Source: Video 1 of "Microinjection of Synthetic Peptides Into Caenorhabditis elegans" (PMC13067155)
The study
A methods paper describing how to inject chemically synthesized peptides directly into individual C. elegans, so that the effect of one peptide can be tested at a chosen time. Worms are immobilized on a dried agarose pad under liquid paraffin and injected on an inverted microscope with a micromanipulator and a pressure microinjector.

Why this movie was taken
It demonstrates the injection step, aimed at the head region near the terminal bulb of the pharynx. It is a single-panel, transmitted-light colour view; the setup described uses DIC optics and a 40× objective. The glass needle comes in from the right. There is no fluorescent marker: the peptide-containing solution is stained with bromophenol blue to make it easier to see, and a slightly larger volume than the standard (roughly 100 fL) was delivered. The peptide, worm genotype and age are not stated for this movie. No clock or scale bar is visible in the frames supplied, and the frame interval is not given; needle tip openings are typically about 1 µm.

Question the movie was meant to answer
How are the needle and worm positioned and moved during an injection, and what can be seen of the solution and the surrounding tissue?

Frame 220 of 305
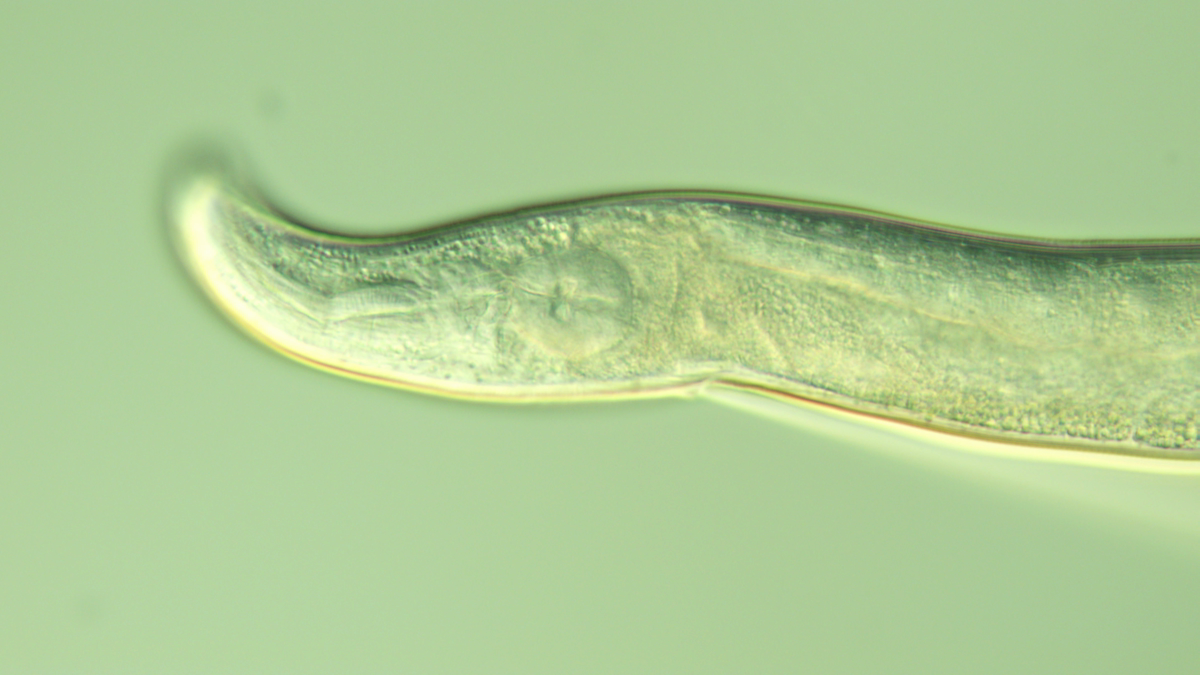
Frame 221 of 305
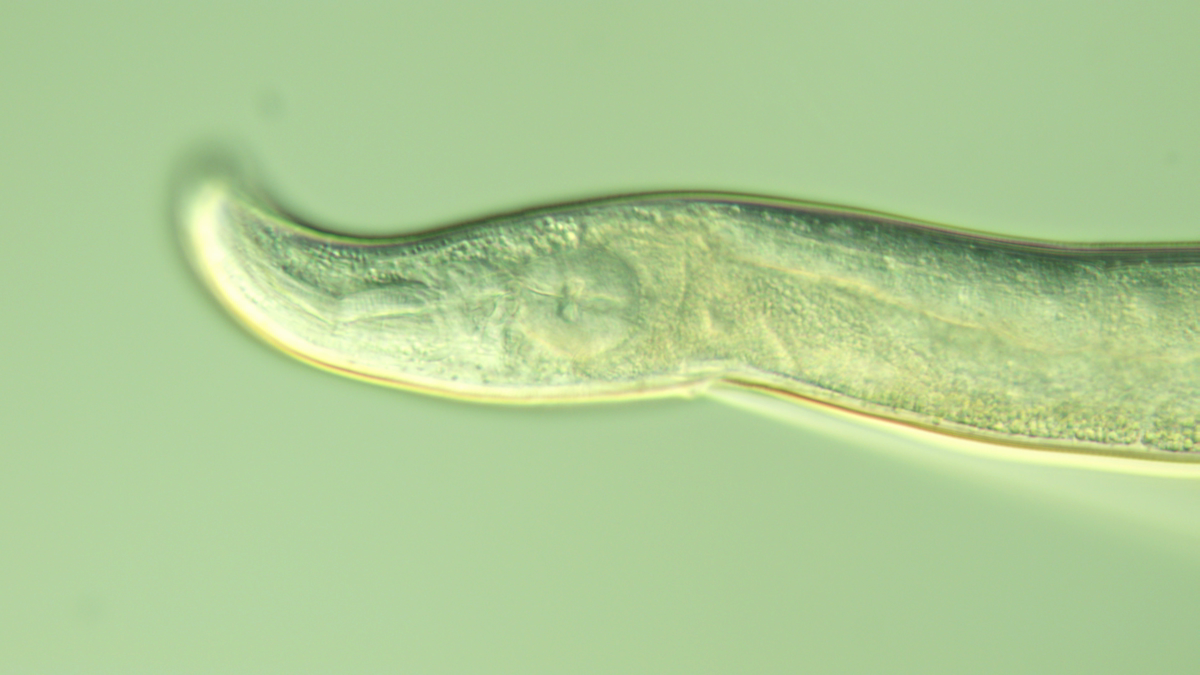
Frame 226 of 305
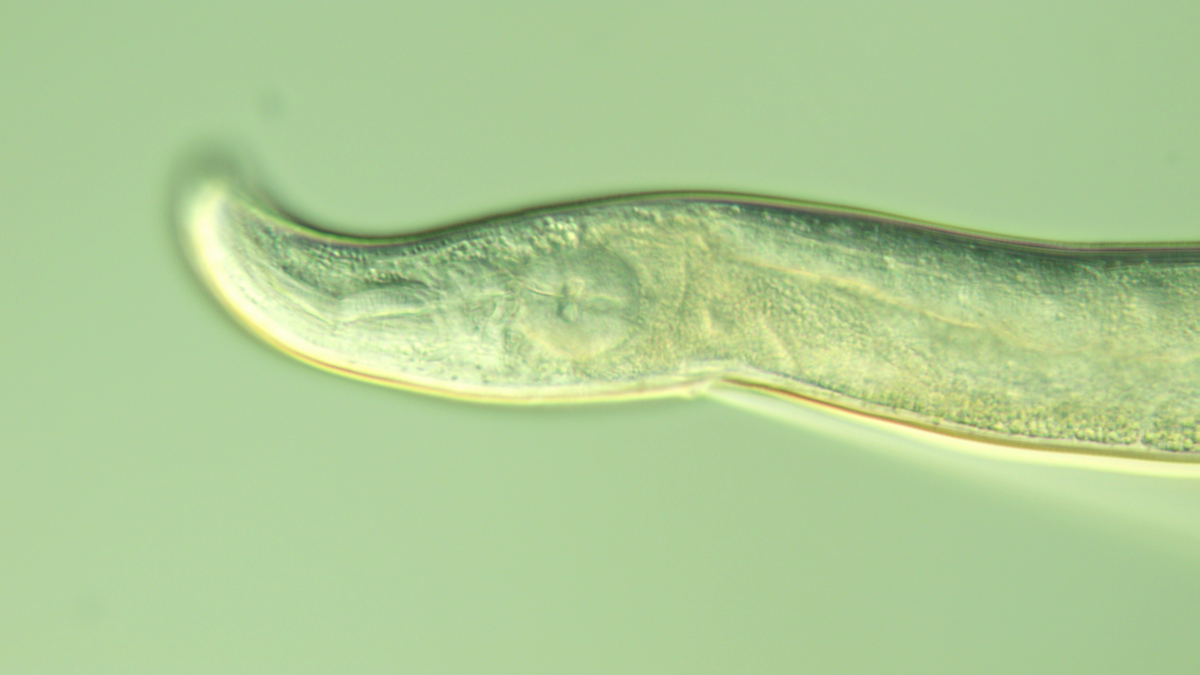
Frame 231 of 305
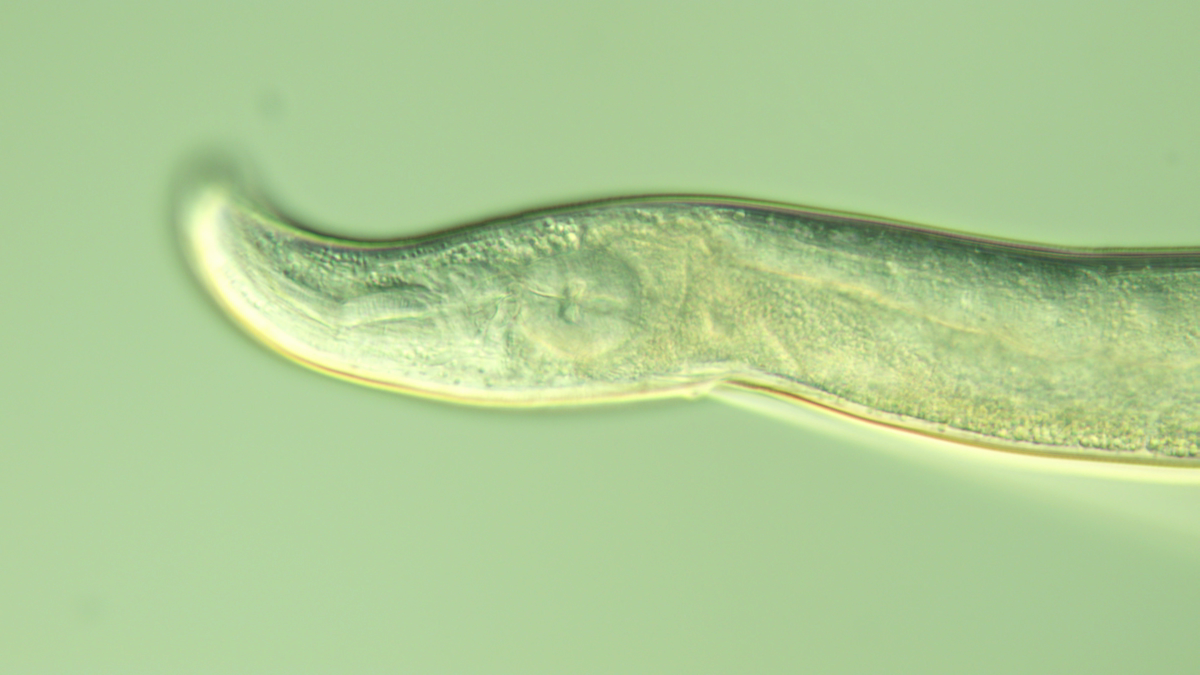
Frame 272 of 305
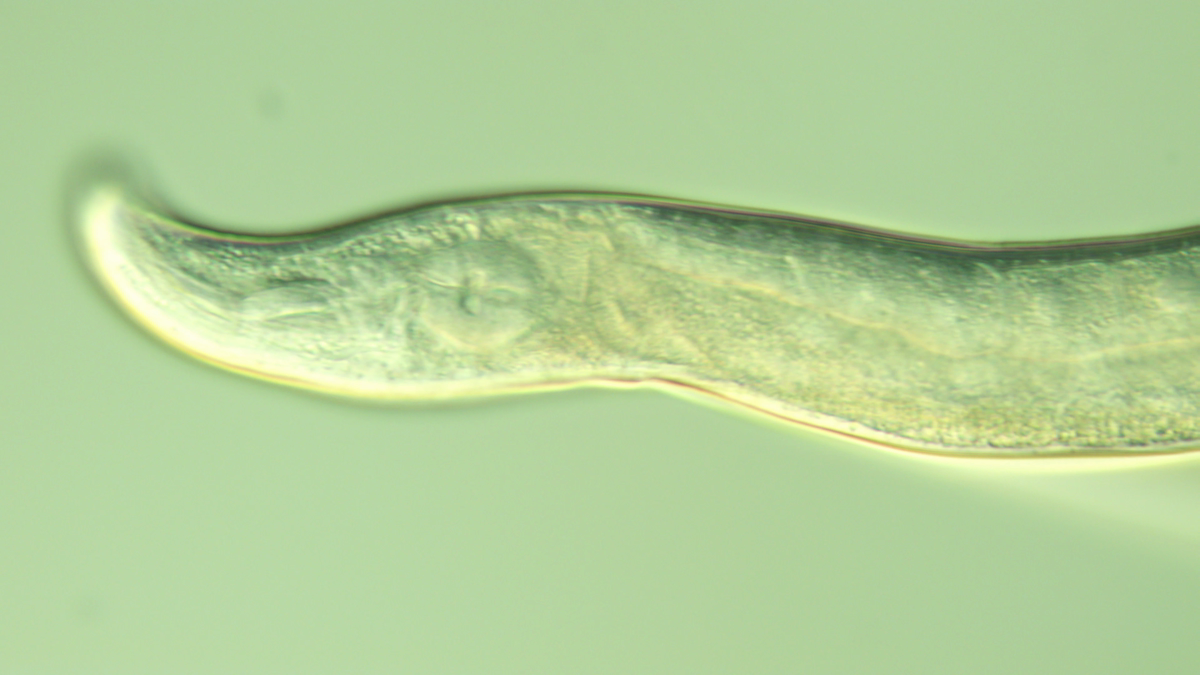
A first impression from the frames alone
A local pale dome swells at the tip and seems to stay confined instead of flushing through the pseudocoelom. Seen (in the earlier notes): a pale dome appears between neighbouring views, enlarges to more than a third of the bulb's width, and the granular tissue beside it compacts while the worm hardly moves. Known: the pseudocoelom is continuous, so fluid released there would be expected to spread along the body. Inference: the solution probably entered a small pocket that resists spreading, such as pseudocoelom pinched off by the pressed body wall, hypodermis, or an intestinal cell. The pinching idea matters because holding the worm against the glass could itself decide where the peptide goes first. The contact-sheet panels at 244-261 show the dome only weakly, so it needs full-resolution checking.

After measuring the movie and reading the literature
Injected fluid forms a local pale bulge
In the one injection filmed, a small pale bulge appears at the hidden needle tip beside the worm's pharynx and the gut granules behind it are pushed away; the authors already use a local spread of this size to judge how much peptide has gone in.

One worm and one injection are available, with no buffer or no-pressure insertion, pressure record, tracer or membrane marker. The bulge can be described; its cause and compartment are inferred.

The first reader's dome is real, in 1 of 1 injection. Each camera image is repeated for about five frames, so the event is five pictures. With the terminal bulb aligned, the posture-matched images 205-236 show no dome. At 248 a pale, granule-free bulge is present between bulb, intestine and body wall, with its rear edge where the hidden tip should be. Its area is 364, 515, 592, 619 and 613 px at 248-271, and its length grows from about a quarter to a half of the bulb. A second alignment gave 458-613 px for the later images, so growth is firm and the plateau approximate. Granular tissue behind it moves back and darkens; bulb texture is unchanged.

Controls inside the movie mostly support a fluid event. Between 199 and 209 the worm slid 33 px off the needle and the fold relaxed, with no dome. Artificial smear gives none. Against this, strong pressing at 157-188 changes brightness in the same window by 138-358 px and in neighbouring windows by more, and tissue behind was also dark at 193-199. The measure is specific only when posture is similar. Part of the later lengthening follows the worm's slide along the needle.

The simplest explanation is the injected drop. The protocol says to inject at this site until the spread is 5-10 um, one sixth to one third of the bulb, and that this movie used more. The same rule is in the 2017 paper, the nearest known result. The bulge is the authors' dose gauge, not an unexpected failure to flush. None of the figures shows it.

The reader's interpretation is partly supported. The visible dome stays in place to 287, after the needle has left: 527-596 px against at most 187 in control windows. That speaks weakly against trapping by the pressed wall. From 293 control windows change almost as much, so later persistence is not claimed. Whether the fluid is all confined is untested: a thin layer would be invisible, the patch is paler and redder rather than blue, and unknown depth prevents a volume balance.

What is left as new is a short description of growth, gut displacement and brief persistence in one worm. The finding is ordinary.

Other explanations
1. Fold relaxation or needle retreat without fluid (0.07). Against: from 199 to 209 the tip retreated 33 px relative to the worm and no dome formed (0-7 px); during 242-265 it moved only 4-5 px per image. For: about half of the later lengthening is at the rear edge, in step with the worm sliding on the needle; and strong pressing earlier (157-188) also changes brightness in this window by 138-358 px.

2. Focus, exposure or smear (0.03). Against: only the tip region loses its pattern; bulb-normalised; smear control gives 0 px.

3. Pocket pinched off by the pressed wall, as the reason for locality (0.15). Not directly tested. Against: the dome outlasts the needle at this site to at least 287. After 293 control windows reach 249-339 px against 333-435 in the dome window, so those frames decide nothing.

4. Injection into intestinal cell or hypodermis. Not excluded. Weakly against the intestine: granules are pushed back as a mass.

5. Invisible spread beside the dome. Not excluded; no blue signal to follow.

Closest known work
Nearest: PMC5576490, Ohno et al. 2017 eLife (opened): same site, injected 'until the diameter of its spread reached approximately 5-10 um (one sixth to one third of the diameter of the terminal bulb of pharynx)', about 100 fL. Differs: no image or time course of the spread in the passages read; effects scored 3-4 h later.

PMC13067155 (opened): same statement, plus this movie.

PMC11647508 (opened in part): 5-carboxyfluorescein, 30-50 pL into the intestine, mostly retained there at 1 h. Different site, hundreds of times the volume, different readout.

PMC9840533 (opened by keyword, no match). PMC7143065 (abstract only).

Left as new: only the description of growth over five images, backward displacement of gut granules, and visibility for a short time after the needle leaves, in one worm.

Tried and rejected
Blue-dye readout: patch turns relatively redder, so spread cannot be mapped by dye. Body width: detector jumped onto the dome at x = 620; other columns change by 1-2 px up to frame 271. Long-baseline flow 236-265: unreliable near the tip. Tip detection failed at frame 45. Rotation-allowed alignment chose a coarse 2-degree step for 259 and 265 and lowered the dome to 458 and 487 px, so the final sizes carry about a 25% method uncertainty and the levelling-off is approximate. Persistence to 305, claimed in my first draft, was withdrawn: from 293 the control windows change almost as much. Literature searches found no imaging of fluid spread after head injection in worms.

